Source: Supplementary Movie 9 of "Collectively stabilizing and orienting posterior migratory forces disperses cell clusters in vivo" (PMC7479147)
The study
The authors use two-photon imaging of living Drosophila embryos to study how primordial germ cells (PGCs), which start as a tight cluster enclosed by the endoderm, come apart. They compare wild type with mutants lacking Tre1, a G protein coupled receptor that earlier work linked to this process.

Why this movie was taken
About 30 crowded cells are hard to follow one by one, so small numbers of labelled PGCs were transplanted into the posterior pole of early embryos that have no PGCs of their own; gastrulation then carries them inside. Left panel: WT PGCs; right panel: tre1 mutant PGCs. Both are filmed within the endoderm before its epithelial-to-mesenchymal transition. The PGCs carry myosin II regulatory light chain-3xGFP (myosin II) and lifeact-tdTomato (F-actin); the legend names myosin II-3xGFP as the signal shown, apparently in a dark-to-bright heat colour scale. The endoderm is not marked. Cyan lines are cell tracks. Frames are maximum intensity projections; the clock runs 0 to 24 min over 25 frames (about 1 min apart). No scale bar.

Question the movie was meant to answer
How do individual WT and tre1 mutant PGCs behave when few other PGCs surround them, and where is myosin II in each cell over time?

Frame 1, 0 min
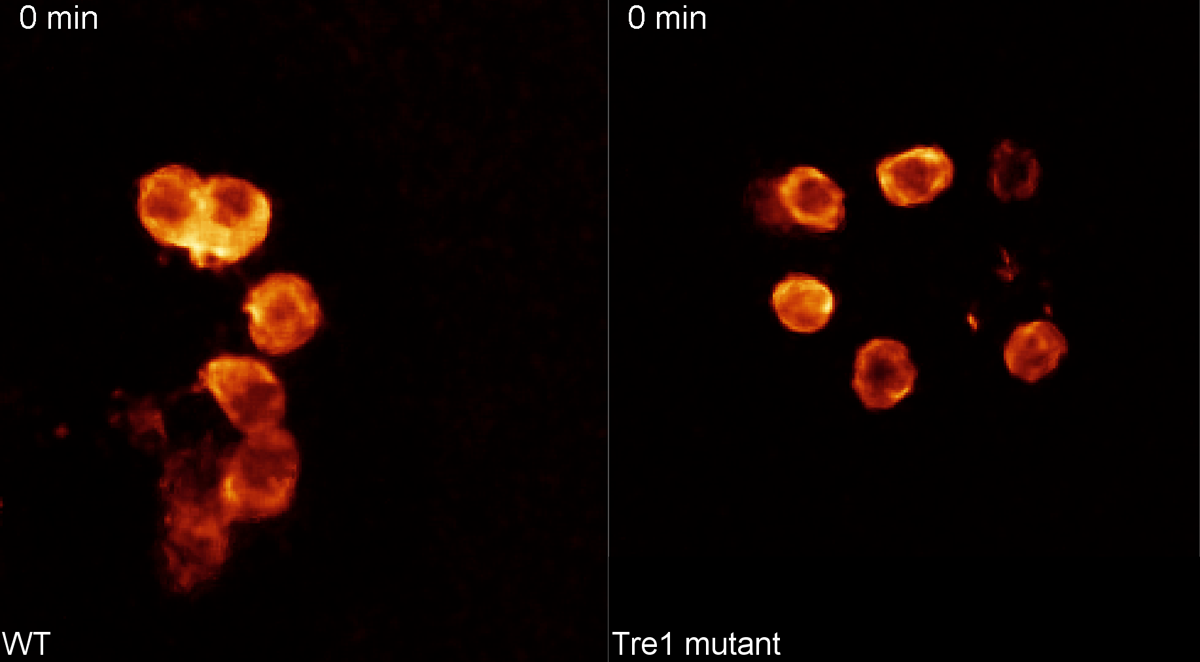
Primordial germ cells are carried into the embryo inside the posterior midgut pocket, and the unlabelled endoderm still encloses them here as an epithelium. To leave, each cell must loosen from its neighbours and become motile. Myosin II pulls on cortical F-actin, so its position shows where a cell is contracting. In earlier work, Tre1 was needed for germ cells to polarise, disperse and cross the midgut. Transplanting a few cells tests whether a mutant cell fails by itself or is simply held by the crowd.

The WT cells already look polarised. Two touching cells at one end of the chain share a broad myosin-rich region, the next cell has a small bright cortical focus on one flank, and the one after it tapers toward its myosin-rich end. Such a pole is probably a contractile rear, but one frame cannot give direction. Several WT cells still touch or overlap in projection, so contact is not fully lost.

The tre1 cells are mostly isolated and rounder, with myosin II around much of the cortex. That rim is uneven, with brighter arcs in some cells, so cortical myosin is present without Tre1. What may be missing is one stable pole. The dim interiors are probably nuclei, which exclude myosin.

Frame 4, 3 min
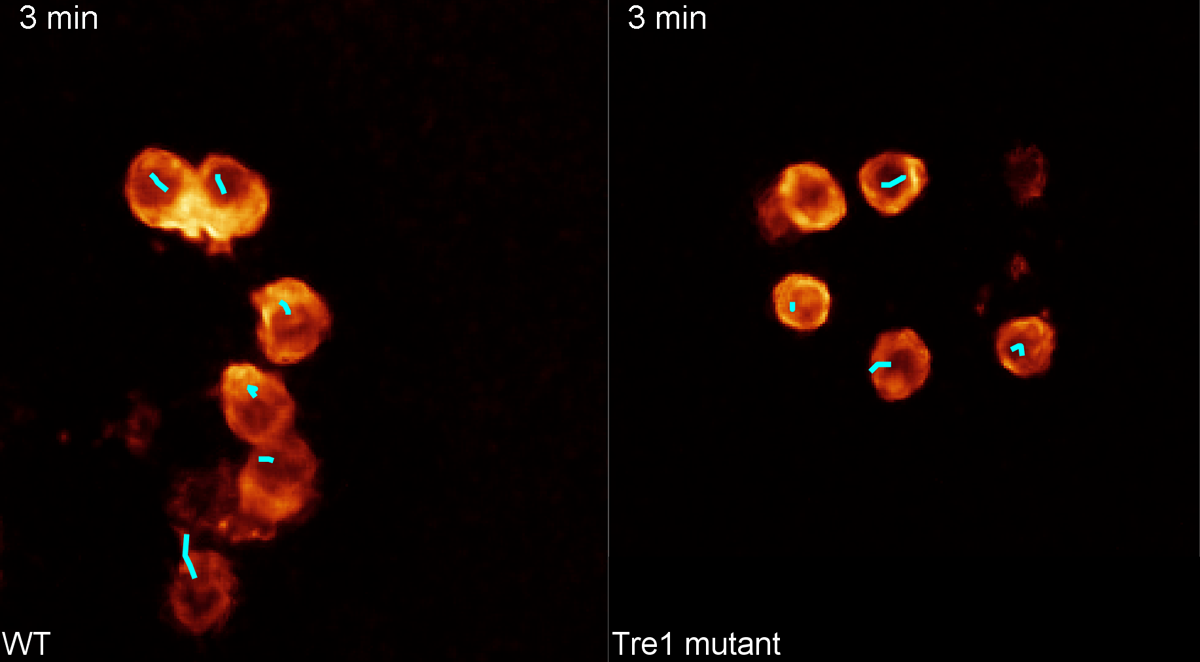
The WT germ cells are moving apart, and several move away from their myosin-rich side, which supports the idea that this side is a contractile rear. The touching pair shifts away from its shared myosin-rich region, with both nuclei lying on the leading side, while small ragged projections persist at the rear. These could be remaining attachments or membrane pushed out by contraction. The next cell edges away from its flank focus, and the tapered cell draws in its pointed end with little net travel. The cell at the opposite end moves farthest and emerges as a separate ring, without an obvious myosin pole. Because the two ends move in opposite directions, uniform tissue drift alone cannot explain the spreading.

The tre1 cells are not immobile: the upper one moves away from a bright cortical arc that stays on its trailing side from 1 to 3 min, the lower one shifts sideways, and the right-hand one turns. In the lower and right-hand cells, however, the brightest stretch of cortex jumps to a different side between minutes, and the left-hand cell barely moves as its one-sided myosin becomes a more even rim. Tre1 may therefore stabilise polarity rather than permit contraction, though three minutes is too short to judge persistence.

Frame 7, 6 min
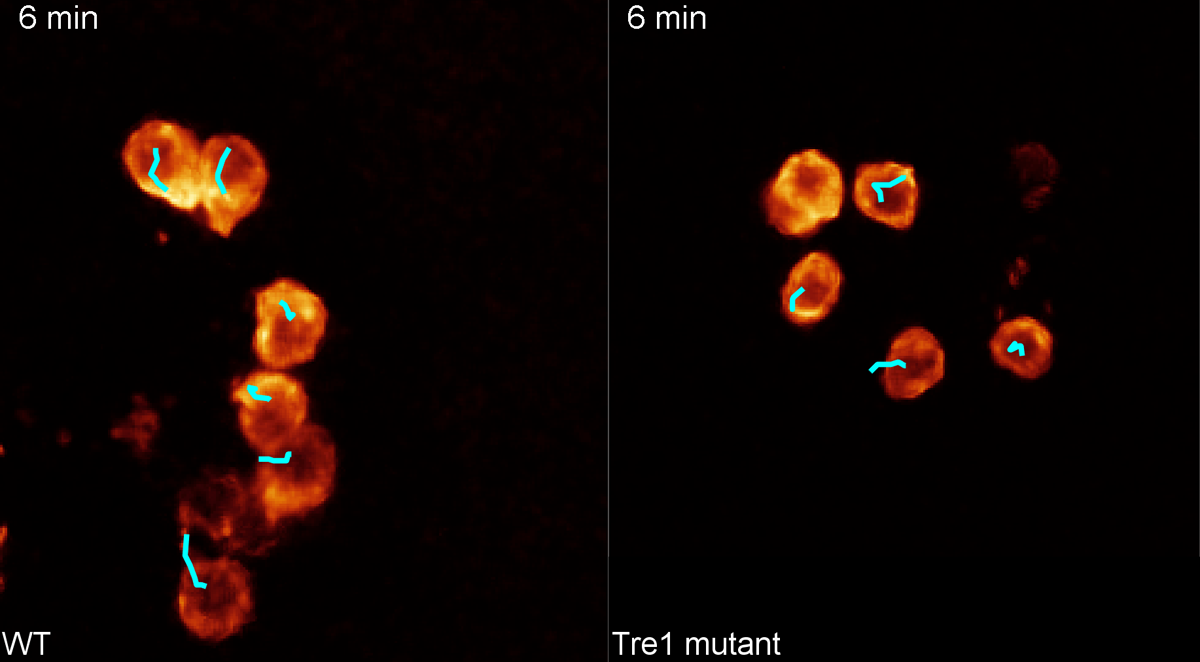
The WT germ cells keep a myosin-rich rear while their bodies pull away from it, the pattern expected when rear contraction drives migration. In the touching pair, both nuclei stay opposite the myosin-rich side. The ragged rear projections of one partner resolve into a single tapered tail, and a cleft now separates this tail from the other cell's rear, although their bodies still touch. The fourth cell moves sideways and rounds up, leaving a small myosin-rich knob on its trailing flank, probably a rear retracting from an attachment. The fifth also shifts away from its brighter side. Polarity is not equally steady in every WT cell: the third redistributes myosin between one end and its flank and gains little distance.

The tre1 cells move too. The formerly slow left-hand cell elongates and advances with a bright arc behind it, so mutants can polarise at least briefly. Another turns sharply with bright spots at several corners, and a third doubles back. This still favours unstable polarity over absent contractility, but one mutant's fairly straight path argues against a uniform defect.

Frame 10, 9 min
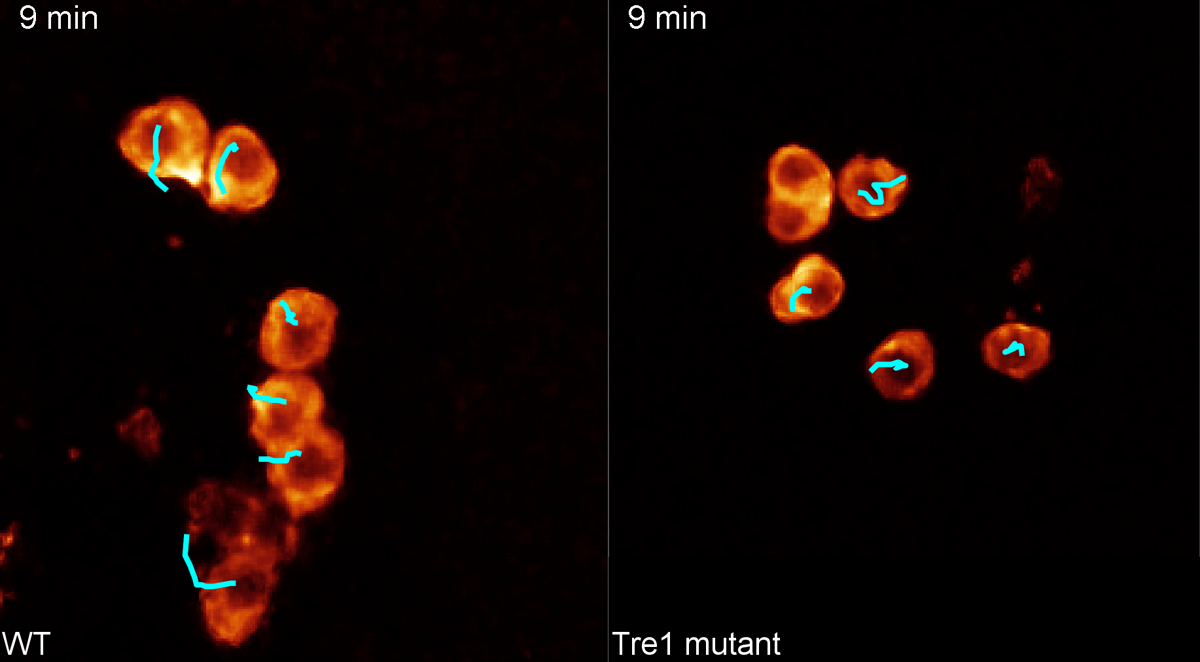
The WT pair is loosening its shared contact as each cell contracts its rear. In one partner, myosin II concentrates into an intense, inward-curving rear edge beside the cleft while the body advances away. The other keeps its tapered tail until 8 min, then draws it in by 9 min, leaving a myosin-rich corner facing its partner. A seam low in myosin now runs between them, though dim signal still spans it, so contact may only be reduced. Rear contraction probably pulls on the last attachments, though adhesion may also be weakening. The fourth cell similarly absorbs its rear knob while moving away from its bright flank. The last cell turns and covers the most ground of the WT cells, with myosin brightening on its trailing side. WT polarity still varies: the third cell's myosin evens out as it gains little ground.

The tre1 cells travel about as far as most WT cells over these minutes, so the mutant defect is not simply slowness. The upper one zigzags the farthest, until it abuts its neighbour, whereas the previously straight-moving lower cell begins to turn back, weakening that earlier exception. The left-hand mutant develops a trailing lobe behind a myosin-rich arc, so local contraction persists. The larger untracked body shows two dim interiors, probably overlapping cells rather than a division.

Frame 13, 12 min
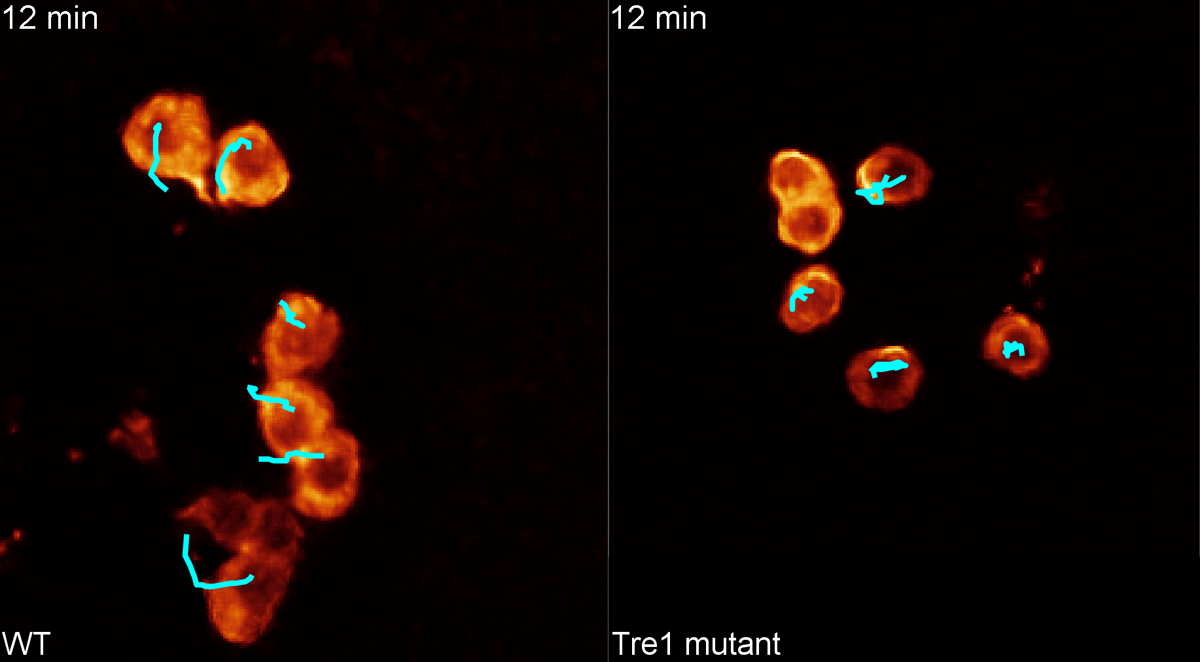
The tre1 germ cells can build a contractile rear, but it forms afresh on another side as they retrace their steps. The lower middle mutant makes this clearest: it is already backing up at 10 min with only a modestly brighter rim at its former front, a strong myosin II arc stands there by 11 min, and by 12 min the arc lies on an adjacent flank while the body shifts away from it. The arc may therefore sustain the reversal rather than start it. The mutant beside the large untracked body backs away as myosin gathers on the side facing that neighbour, and keeps that pole through 12 min. Contact might trigger its turn, but the lower cell turns without a visible labelled neighbour. The left-hand mutant absorbs its trailing lobe as its arc shifts, and the right-hand one circles in place. The two reversing mutants travel as far as WT cells do, so Tre1 probably governs where the pole sits more than motility itself.

The WT pair separates unevenly: the seam between them blurs shut again at 10 to 11 min, then reopens by 12 min as one partner's broad rear edge narrows to a myosin-rich tail that still appears to bridge the cleft at its base. That cell stalls while its partner turns outward. The fifth WT cell keeps its overall heading, whereas the third and fourth gain little ground.

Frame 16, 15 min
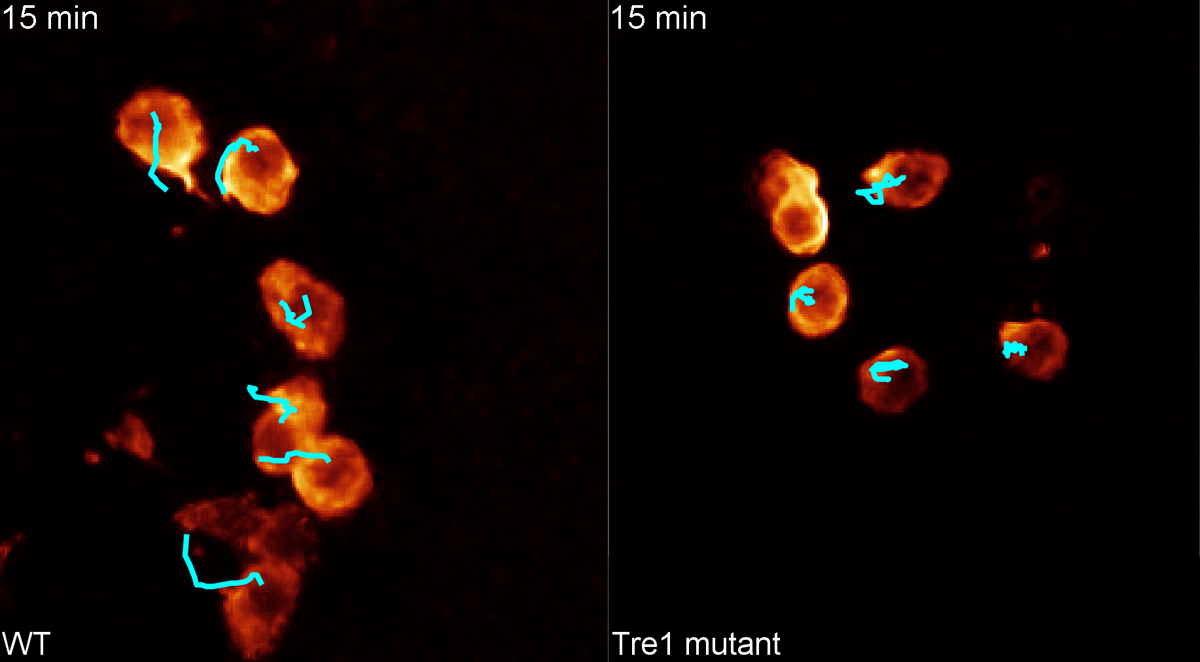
The WT pair finishes separating while each partner keeps a contractile rear. The tethered partner inches away as myosin II concentrates at the neck of its tail, which thins and no longer visibly bridges the cleft by 15 min. Its neighbour edges off with a bright flank facing back toward it, though a bright corner also appears at its front, so front myosin is not excluded. The third and fourth cells, slow until now, come apart too: the fourth gathers myosin on the side facing the third and its nucleus shifts the opposite way, while the third turns and pulls clear, with small bright spots on its trailing side. The fourth and fifth stay in contact. WT cells can therefore repolarise, perhaps away from contact, although tissue forces could contribute.

The tre1 cells polarise too, with unequal persistence. The upper mutant has kept its bright rear on the same side since about 11 min and moves steadily away from it, so a mutant can hold a pole for several minutes. The right-hand one shifts away from a bright rear corner. The lower one loses its earlier arc, rebuilds one by 14 min on the side it had been heading toward, and doubles back. The left-hand cell's arc spreads into an evener rim with little travel. Contraction remains available without Tre1; sustained direction is less reliable.

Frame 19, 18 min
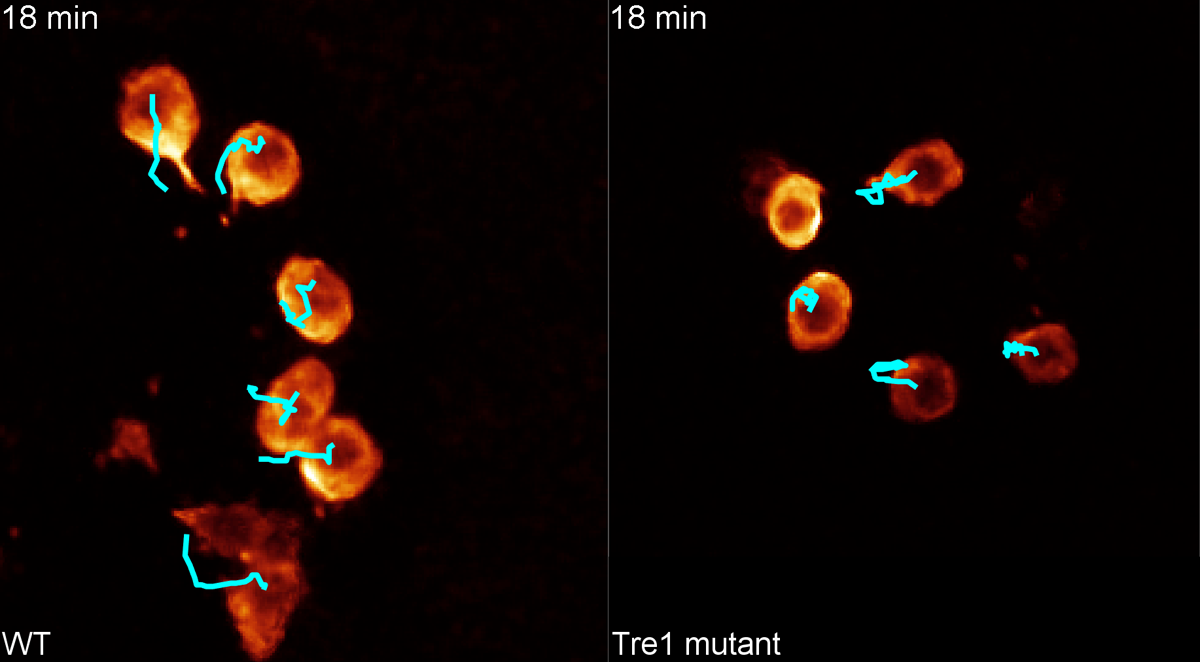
The WT germ cells are consolidating a rear-to-front axis, and the upper partner's stretched tail appears to break. A dim thread from its tail still reaches toward its neighbour at 16 min; at 17 min the tail is shorter and an elongated fragment lies just beyond the thread's former end. The thread probably snapped under tension and left its tip behind, though the fragment also sits beyond the neighbour's new tail and could be shed from that cell. The upper body then outpaces the shortened tail's tip, so the tail may still be anchored. The neighbour loses its bright front corner and forms a tail opposite its nucleus. The third cell rounds up and advances with myosin II along its trailing edge. The fourth instead loses its patch and turns back toward the third, which weakens my suggestion that cells repolarise away from contact. The fifth concentrates myosin on its outer flank and edges away.

The upper, lower and right-hand tre1 cells all shift the same way, so drift may contribute, though the left-hand mutant does not follow. The upper one keeps a tapered rear on the same side as at 15 min; the lower moves farthest, with a modest myosin focus on its trailing flank, largely undoing its earlier path. In the untracked body, one lobe fades, leaving a single ring, consistent with overlapping cells, though lobe retraction is possible.

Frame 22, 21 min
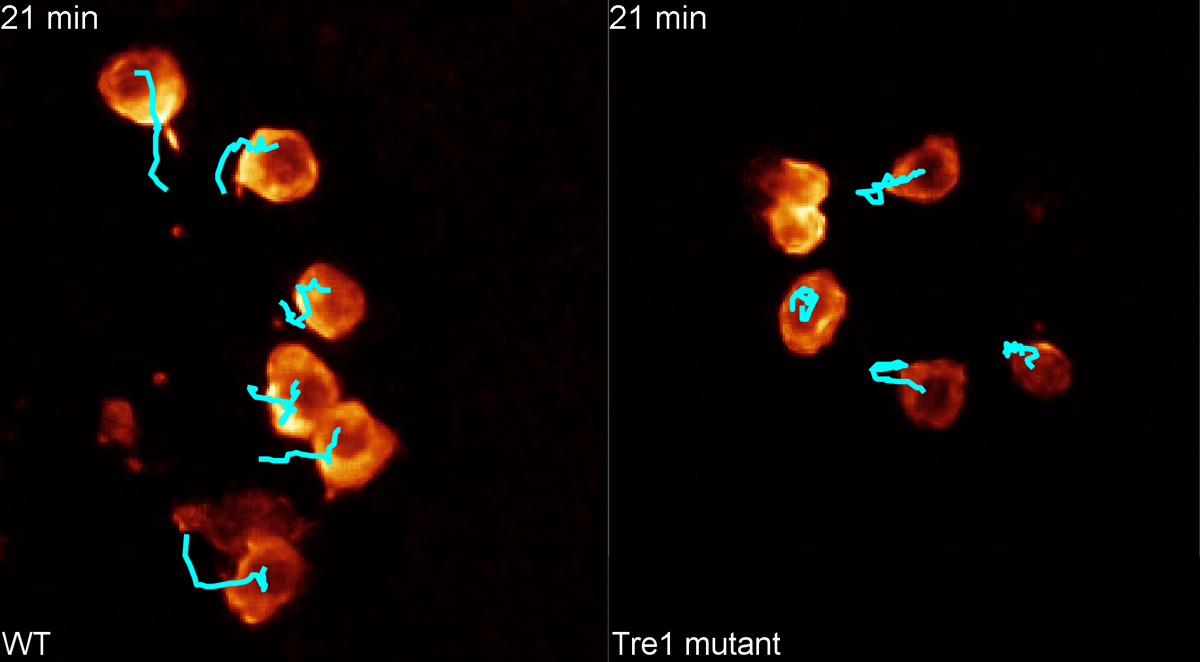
The WT germ cells now pull in their rears as they move on. The upper partner's tail tip holds still from 17 to 19 min, springs forward by 20 min, then rests again at 21 min while the body continues to advance. This stop-and-jump supports the idea that the tail was anchored and gave way under myosin tension, but the new pause suggests the tip may have caught again, so this was perhaps not its last attachment. The body rounds up and leaves a bright stub that may be pinching off. Its neighbour's tail also shortens as myosin II builds at the tail base, opposite the nucleus. The third cell advances with a brightening trailing flank. The fourth rebuilds an intense flank patch away from its neighbours, whereas the fifth edges away from its rear as that patch disperses. These two still touch.

The right-hand tre1 cell turns away from a brief myosin cap, while the left-hand cell's bright arc changes sides as it turns in place. The upper and lower cells advance only slightly, and their trailing myosin weakens. These differing paths argue against drift alone. The untracked body regains its second lobe, weakening simple retraction; overlapping cells remain likely, though its bright waist leaves this open.

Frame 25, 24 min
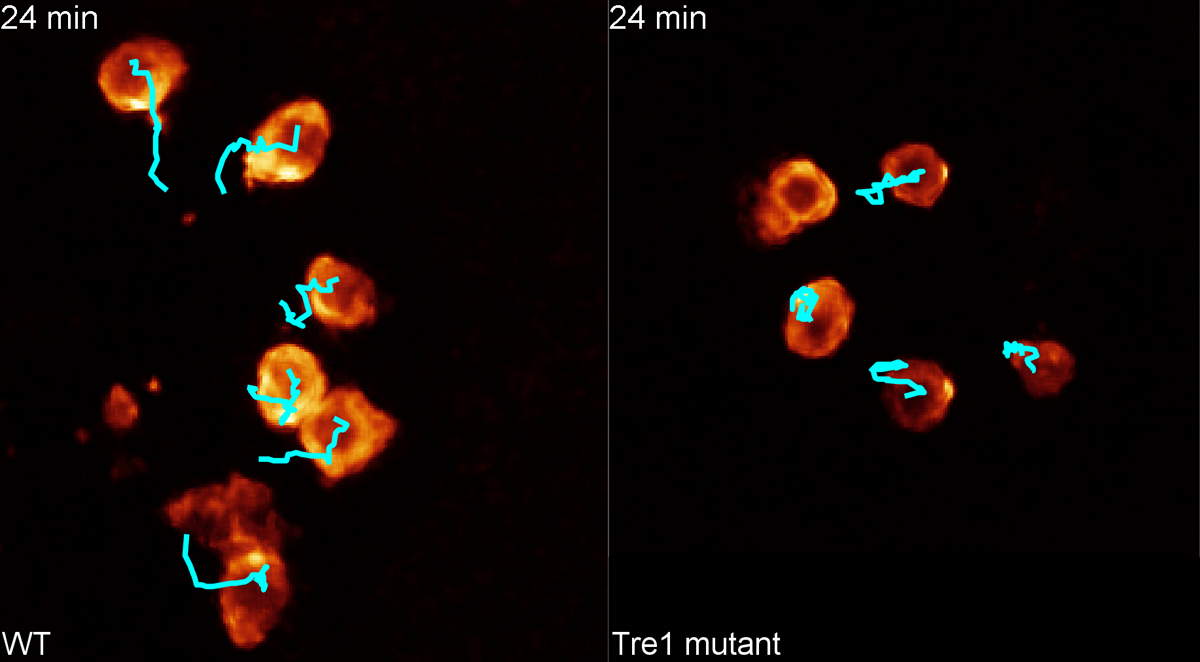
The *tre1* germ cells end by rebuilding myosin II at the wrong end: in the upper and lower mutants an arc stands at the former leading edge by 23 min, and by 24 min both bodies have backed away from it. The upper cell begins backing at 22 min, before a bright arc is visible, so the arc may reinforce the reversal rather than start it. The left-hand mutant shifts slightly the other way, so drift alone is unlikely. A contractile rear therefore works without Tre1, and can last several minutes, but is eventually replaced. The untracked body becomes one ring overlapping a dimmer lobe, favouring two overlapping cells.

WT cells can also steer. The upper partner's tail tip moves again at 23 min and its stub shrinks toward the body, so retraction now looks likelier than pinching off. Its neighbour advances from its rear, then spreads myosin along the adjacent flank and elongates away from it in a new direction. The last cell gathers myosin facing the dim neighbouring body and stretches away. The fourth and fifth remain in contact.

With few neighbours, three of the six tracked WT cells are clearly free, while mutants double back, suggesting Tre1 acts on individual germ cells, probably by fixing the rear in one place. In intact clusters, the rear RhoA activator RhoGEF2 is randomly oriented and less strongly polarised without Tre1 (PMC9473612).

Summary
Germ cells move by contracting myosin II over F-actin at the rear while the body advances away, so directed travel requires the contractile pole to stay in place. In WT, the touching pair starts with a shared myosin-rich region at 0 min and pulls away from it by 6 min. A seam opens at 9 min, blurs shut at 10 to 11 min and reopens by 12 min; the last visible bridge is gone by 15 min. A dim thread from one partner's tail then breaks at about 17 min, apparently leaving a fragment. Its shortened tail tip holds still, springs forward by 20 min, pauses until 22 min and retracts again by 23 min. The third cell pulls clear around 15 min, while the fourth and fifth still touch at the end. WT cells also turn, by shifting myosin to a new flank.

The *tre1* cells build myosin arcs too, and move away from them. The upper mutant keeps its rear on one side from about 11 to 17 min, and the lower one holds a weaker trailing focus from 14 to 20 min. Poles are eventually replaced, so these cells reverse (7 to 12 and 22 to 24 min), the others turn in place, and most paths fold back.

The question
Partly answered. With few labelled neighbours, path lengths summed over three-minute steps are similar, about 1.0 to 1.7 cell diameters in both genotypes, but net travel from 1 to 24 min is about 0.5 to 1.4 diameters in WT and 0.1 to 0.6 in *tre1*. The ranges meet: the wandering fourth WT cell is no straighter than the straightest mutant. The *tre1* cells are motile and contractile, but myosin alternates between an uneven rim and poles that last minutes before moving. This fits a defect within each cell in holding or orienting polarity, rather than only restraint by the crowd. In intact clusters, *tre1* germ cells also keep moving and turning, with RhoGEF2 randomly oriented (PMC9473612). The mutants began mostly apart, so their ability to break contacts is barely tested. Few cells, projection, unmarked endoderm and possible tissue drift also limit the comparison.

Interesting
First, the WT tail tip moves in jumps: still from 17 to 19 min while the body advances, forward by 20 min, still again to 22 min. It was probably anchored, perhaps more than once, to a germ cell or unseen endoderm; I am moderately confident. Imaging E-cadherin and a membrane marker, and cutting the tail by laser, would test adhesion and tension.

Second, in *tre1* cells an arc stands at the former front as or after the cell turns back: the lower one backs up before its strong arc at 11 min, and the upper one at 22 min before its arc at 23 min. Front contraction may therefore sustain a reversal begun otherwise, or start it below what this signal shows. Tre1 might normally suppress competing poles. Confidence is low, as one-minute sampling blurs the order. Faster volumetric imaging, and optogenetic RhoA activation at the front of WT cells, would test cause.

Third, myosin sometimes gathers on the side facing a neighbour before or as cells part (WT fourth cell, 15 min; a mutant, about 10 to 12 min), hinting at contact repulsion. Confidence is low, because the WT cell later turned back. Transplanting single cells versus pairs and scoring myosin position against contact would test it.

